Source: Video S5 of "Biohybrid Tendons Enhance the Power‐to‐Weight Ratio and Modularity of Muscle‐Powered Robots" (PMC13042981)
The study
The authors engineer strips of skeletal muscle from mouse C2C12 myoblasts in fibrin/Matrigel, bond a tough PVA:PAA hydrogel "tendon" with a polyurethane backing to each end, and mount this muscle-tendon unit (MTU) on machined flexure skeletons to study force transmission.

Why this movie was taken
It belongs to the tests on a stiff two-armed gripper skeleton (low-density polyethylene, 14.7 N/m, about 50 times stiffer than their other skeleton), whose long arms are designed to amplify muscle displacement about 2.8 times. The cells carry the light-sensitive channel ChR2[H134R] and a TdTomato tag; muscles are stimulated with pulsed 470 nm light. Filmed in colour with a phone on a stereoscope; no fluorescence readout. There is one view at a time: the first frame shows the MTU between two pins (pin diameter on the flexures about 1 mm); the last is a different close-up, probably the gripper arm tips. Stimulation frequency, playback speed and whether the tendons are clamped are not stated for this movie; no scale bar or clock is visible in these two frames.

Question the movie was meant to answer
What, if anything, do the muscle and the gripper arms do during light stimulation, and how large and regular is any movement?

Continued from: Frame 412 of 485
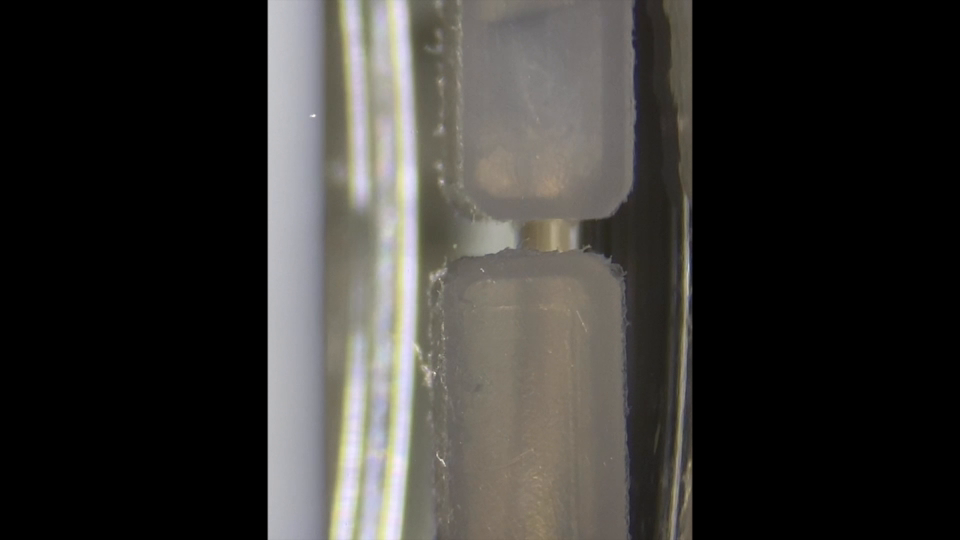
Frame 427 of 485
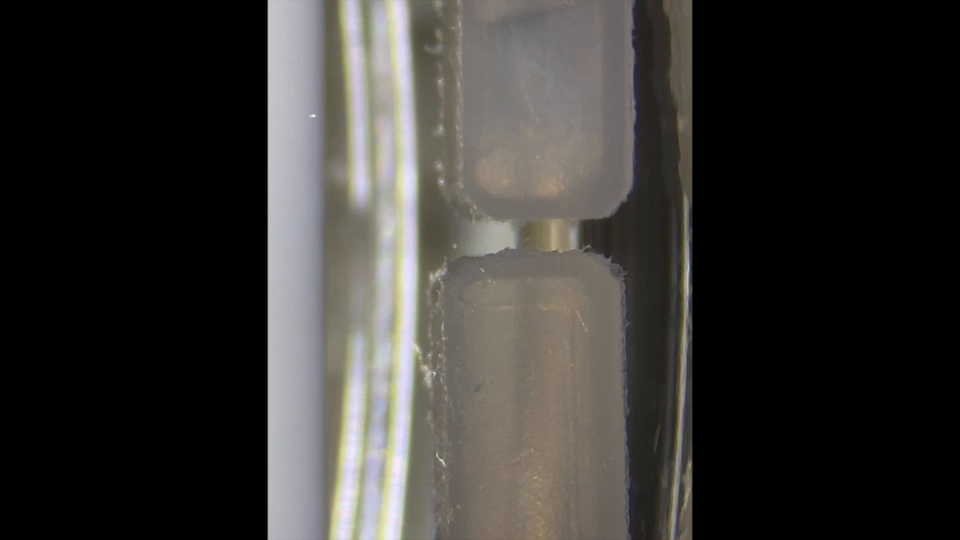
The muscle, still out of view, probably receives its sixth pulse of this clip and produces a sixth stroke. Light is on the arms at frames 413 to 415, the lower tip is closest at frame 416, and the gap has reopened by about frame 422, with relaxation as complete as before.

Excitability is largely maintained. ChR2[H134R] partly inactivates in light, and in other work recovery was still incomplete after 3 s of darkness (PMC3772068), so repeated pulses may open it less strongly; muscle can also fatigue. Either would show as a shrinking stroke. The first two strokes of the clip are about a tenth larger than the fourth to sixth, a difference not much larger than the measuring error, so at most a small decline has occurred. A twitch can stay steady while channel current falls, as long as each flash still brings the myotubes to threshold. The clip may have begun mid-train, so any larger initial response could already be over.

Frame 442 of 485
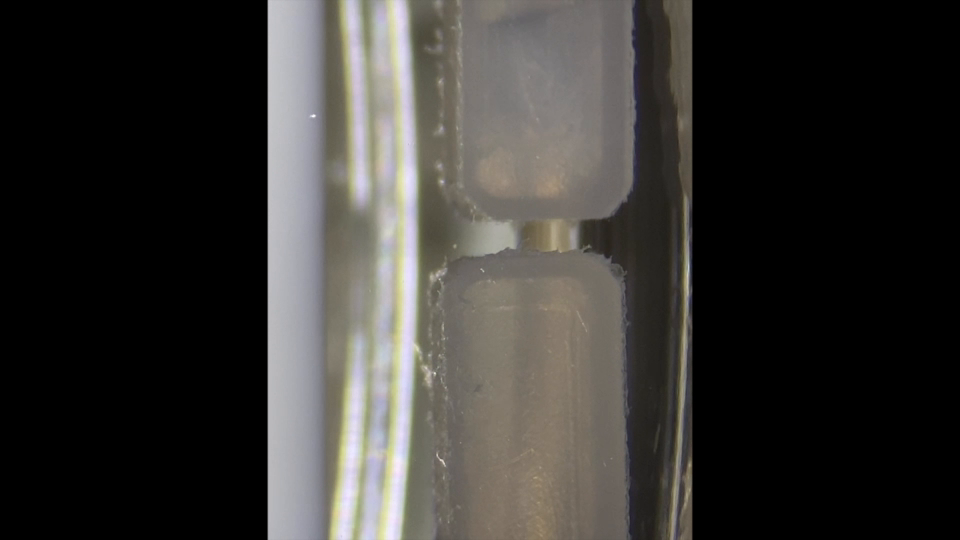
The muscle, out of view, probably receives its seventh pulse of this clip and again draws the lower arm toward the upper one. Light is on the arms at frames 428 to 430, the lower tip is closest at frames 431 to 432, and it is back at rest by about frame 438.

The two views together now trace the whole chain. In the muscle view, each flash shifted the strip's ends by several micrometres and the upper pin by a micrometre or two at most; here, each flash gives a small closing of the gripper with the same lag and a similar relaxation. The tendons therefore transmit at least part of the force at every pulse. They may also absorb some of it, since the muscle end moved more than the pin, but flexing of the bent strip would reduce the transmitted stroke too. The comparison assumes that both clips record the same preparation and drive. The smallness of the stroke is mainly what a weak muscle should produce against a stiff flexure.

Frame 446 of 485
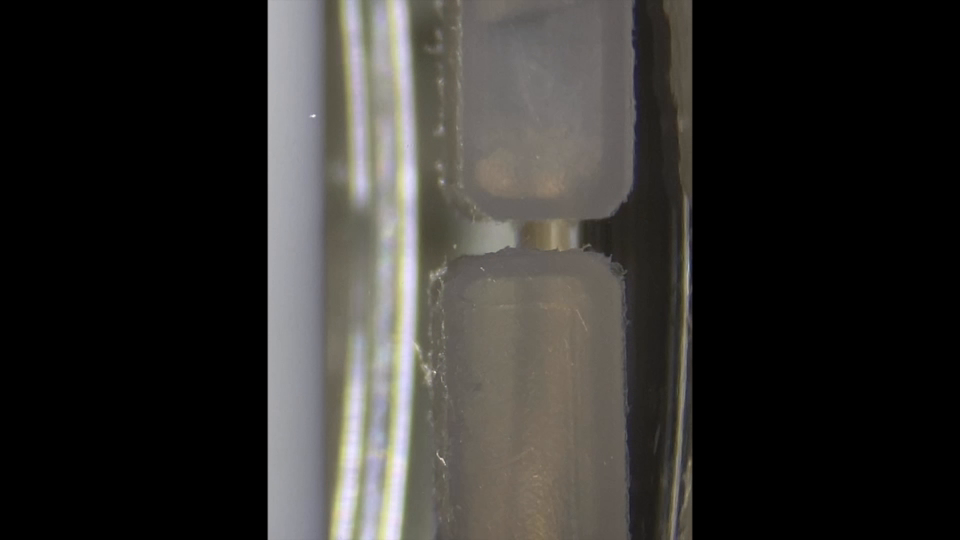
The muscle, out of view, probably receives its eighth pulse of this clip and drives the rising half of another twitch. The light is on for three consecutive frames, 443 to 445, and off by 446. At real-time playback that is about 0.1 s of light in a cycle of 0.5 s.

The lower arm stays at rest in the first two lit frames, covers about two-thirds of its stroke by frame 445 and is at its closest to the upper arm at frame 446. The lag of roughly 0.05 s before visible motion would cover depolarisation, calcium release and take-up of slack in tissue and tendon. The fast rise after it reflects cross-bridges forming together across many myotubes. The upper arm stays still within measuring error, and the stroke is about 4 per cent of the gap.

In other work, ChR2-driven twitches in mouse muscle gained nothing from pulses longer than 50 ms (PMC4475236), so this flash is probably already longer than the muscle needs.

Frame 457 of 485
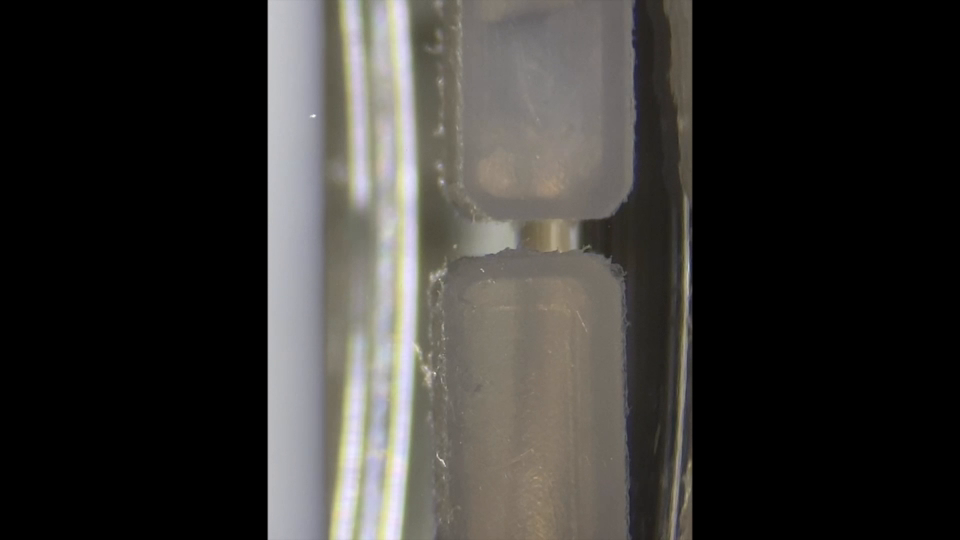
The muscle, out of view, relaxes from its eighth twitch, and the stiff flexure springs the lower arm back. From its closest point at frame 446 the lower tip is about halfway back near frame 450 and at rest by about frame 453, after which it holds still to frame 457. At real-time playback the half-relaxation takes about 0.13 s.

The return is smooth, faster at first and then tapering. That fits calcium being pumped back into the sarcoplasmic reticulum while the remaining cross-bridges detach, with the flexure supplying the restoring force. The skeleton's own recoil is probably quick compared with this, so the muscle most likely sets the pace, although drag from the bath could contribute. In other work, cultured C2C12 myotubes can relax more slowly than adult muscle, yet no late tail of force remains here when the next pulse is due. The rise, about 0.1 s from light onset, is quicker than the full relaxation, as is usual for a twitch.

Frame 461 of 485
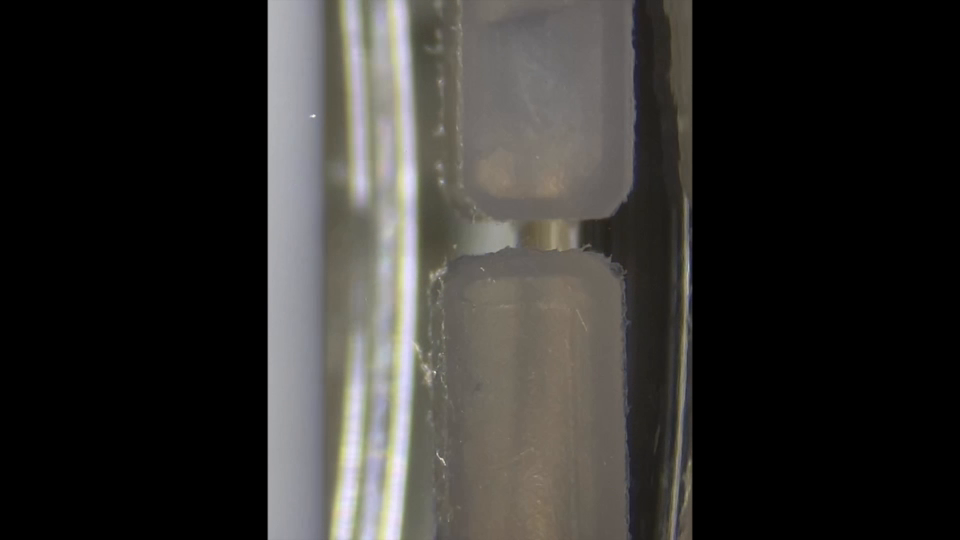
The muscle, still out of view, probably receives its ninth pulse of this clip and starts a ninth stroke. Light reaches the arms for frames 458 to 460 and is off by 461, starting exactly 15 frames after the previous pulse and lasting just as long, so the drive is regular.

The lower tip moves toward the upper tip, reaching about two-thirds of its stroke at frame 460 and nearly all of it at frame 461, while the upper tip and a speck beside the gap hold still within measuring error. At real-time playback that is about 0.1 s after ChR2 opens, when cross-bridge force should be near its peak. On the guessed tip size the stroke is about 7 to 21 µm.

The shift is small but not a lighting effect. It begins while the light is still steady, continues after it goes off, and matches the previous strokes in size, direction and timing. Only the time-locked repetition makes so small a twitch convincing.

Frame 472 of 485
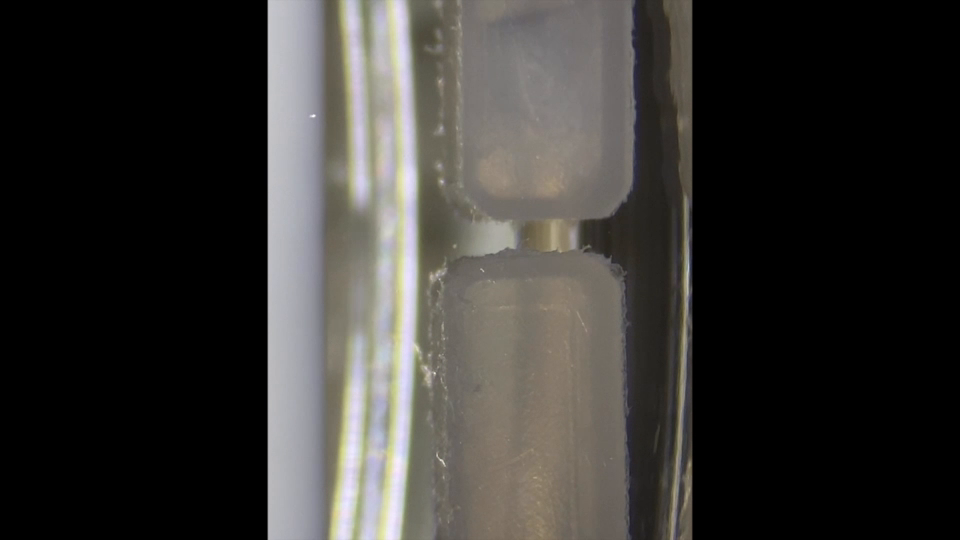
The muscle, out of view, relaxes from its ninth twitch, and the lower arm recoils. The lower tip is still at its closest to the upper one at frame 462, about halfway back near frame 465, and at or near rest by about frame 470. The marks along the lower arm settle back together, in the direction expected when cross-bridges detach and the flexure pushes the arm out again.

The recoil follows the same course as after the eighth pulse, so relaxation as well as contraction is reproducible. It finishes before the next flash, and the gap returns to its earlier resting width with no lasting offset. Contraction therefore does not accumulate, and the myotubes clear their calcium fully enough in each cycle to begin the next twitch from rest. No extra movement appears in the few quiet frames before the next pulse, so there is no sign of spontaneous twitching.

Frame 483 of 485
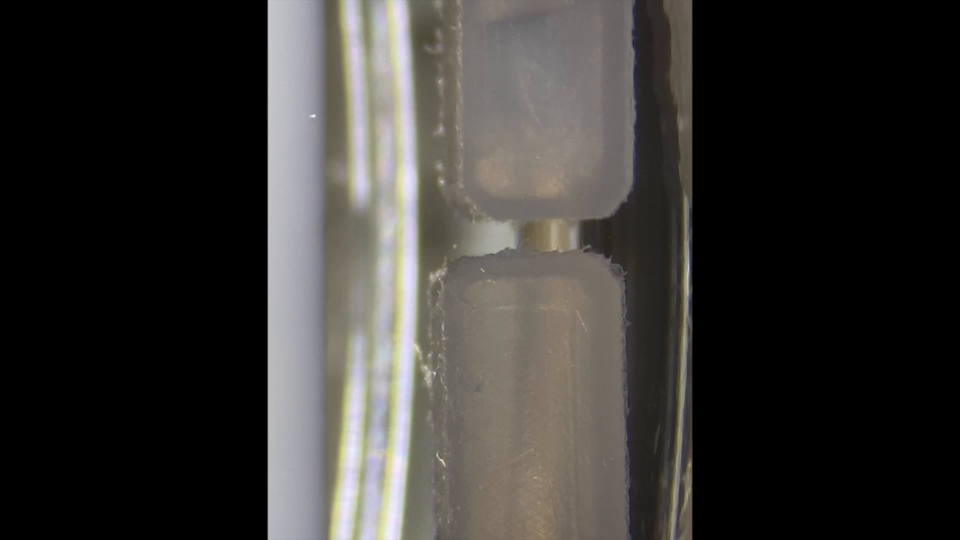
The muscle, out of view, probably receives its tenth pulse of this clip and delivers a tenth stroke. Light is on the arms at frames 473 to 475, the lower tip is closest to the upper one at frame 476, and it is about nine-tenths of the way back by frame 483.

All ten strokes in this view have nearly the same size, about 4 per cent of the gap with a pulse-to-pulse spread of about 5 per cent, and the same timing. Together with the six twitches in the muscle view, sixteen flashes thus give sixteen small mechanical responses. The muscle is alive, excitable and coupled to the skeleton.

The stroke is tiny because of a stiffness mismatch: a transmitted force of roughly 0.03–0.1 mN bends a 14.7 N/m flexure only a few micrometres, and the long arm enlarges that to about 7–21 µm on the guessed tip size. The same force would deflect the roughly 50-fold softer skeleton about 50 times as far, less whatever force the muscle loses by shortening.

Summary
In this biohybrid actuator, 470 nm light should open ChR2 and depolarise the C2C12 myotubes. The calcium they release would drive myosin to pull on actin, and hydrogel tendons would pass that force to a stiff flexure whose long arms enlarge the stroke. The movie shows the stimulus and both ends of this chain, and every flash is followed by a small mechanical response that is hard to see by eye.

In the muscle view (frames 121–215), six flashes light the strip, starting at frames 128, 143, 158, 173, 188 and 203. After each, the strip's upper end moves toward the lower pin by about 6–7 µm and its lower end swings sideways by about 10 µm, if the pins are 1 mm wide, and both return before the next flash. The lower pin stays still and the upper pin shifts by at most about 2 µm, so the muscle works almost isometrically. The clip probably opens on the tail of an earlier twitch. In the gripper view (336–485), ten more flashes arrive every 15 frames from 338 to 473. After each, the lower arm approaches the upper one and springs back, while the upper arm stays still within measuring error.

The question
The movie answers this. Both the muscle and one gripper arm twitch once per light pulse. The gap between the arm tips narrows by about 4 per cent, or 0.7 per cent of a tip's width, which is 7–22 µm if a tip is 1–3 mm wide. The ten strokes differ by only about 5 per cent (standard deviation). Movement begins about two frames after light onset, peaks at three to four frames, is half reversed about four frames later, and is over before the next pulse, so twitches neither fuse nor accumulate. At 30 frames per second in real time the drive is 2 Hz, with a peak at about 0.1 s. The spacing matches this paper's clip labelled 2 Hz, but another of its clips labelled 4 Hz has the same spacing, so playback speed is not certain. The force, roughly 0.03–0.1 mN, rests on the guessed tip size and the designed 2.8-fold gain. Between the two views there are only title cards.

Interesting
1. Only the lower arm moves measurably, although the gripper has two arms. One attachment may be fixed, or the arms may differ in stiffness or friction. Confidence is high for the asymmetry and low for its cause. Filming both pins and both arms together, or swapping the muscle's ends, would test it.

2. The muscle's ends shift several micrometres while the upper pin moves by 2 µm at most. Stretch in the tendon or its bond, or flexing of the bent strip, may absorb part of the stroke. The difference is clear, but the pin movement is near the measuring limit. Tracking beads in muscle, tendon and pin during a twitch would show where the motion is lost.

3. The strokes stay nearly constant through ten pulses, with the first two perhaps a tenth larger. This could be slight ChR2 inactivation, early fatigue or measuring error, and confidence in a real decline is low. Longer trains, with calcium imaging and electrical stimulation for comparison, would separate these.

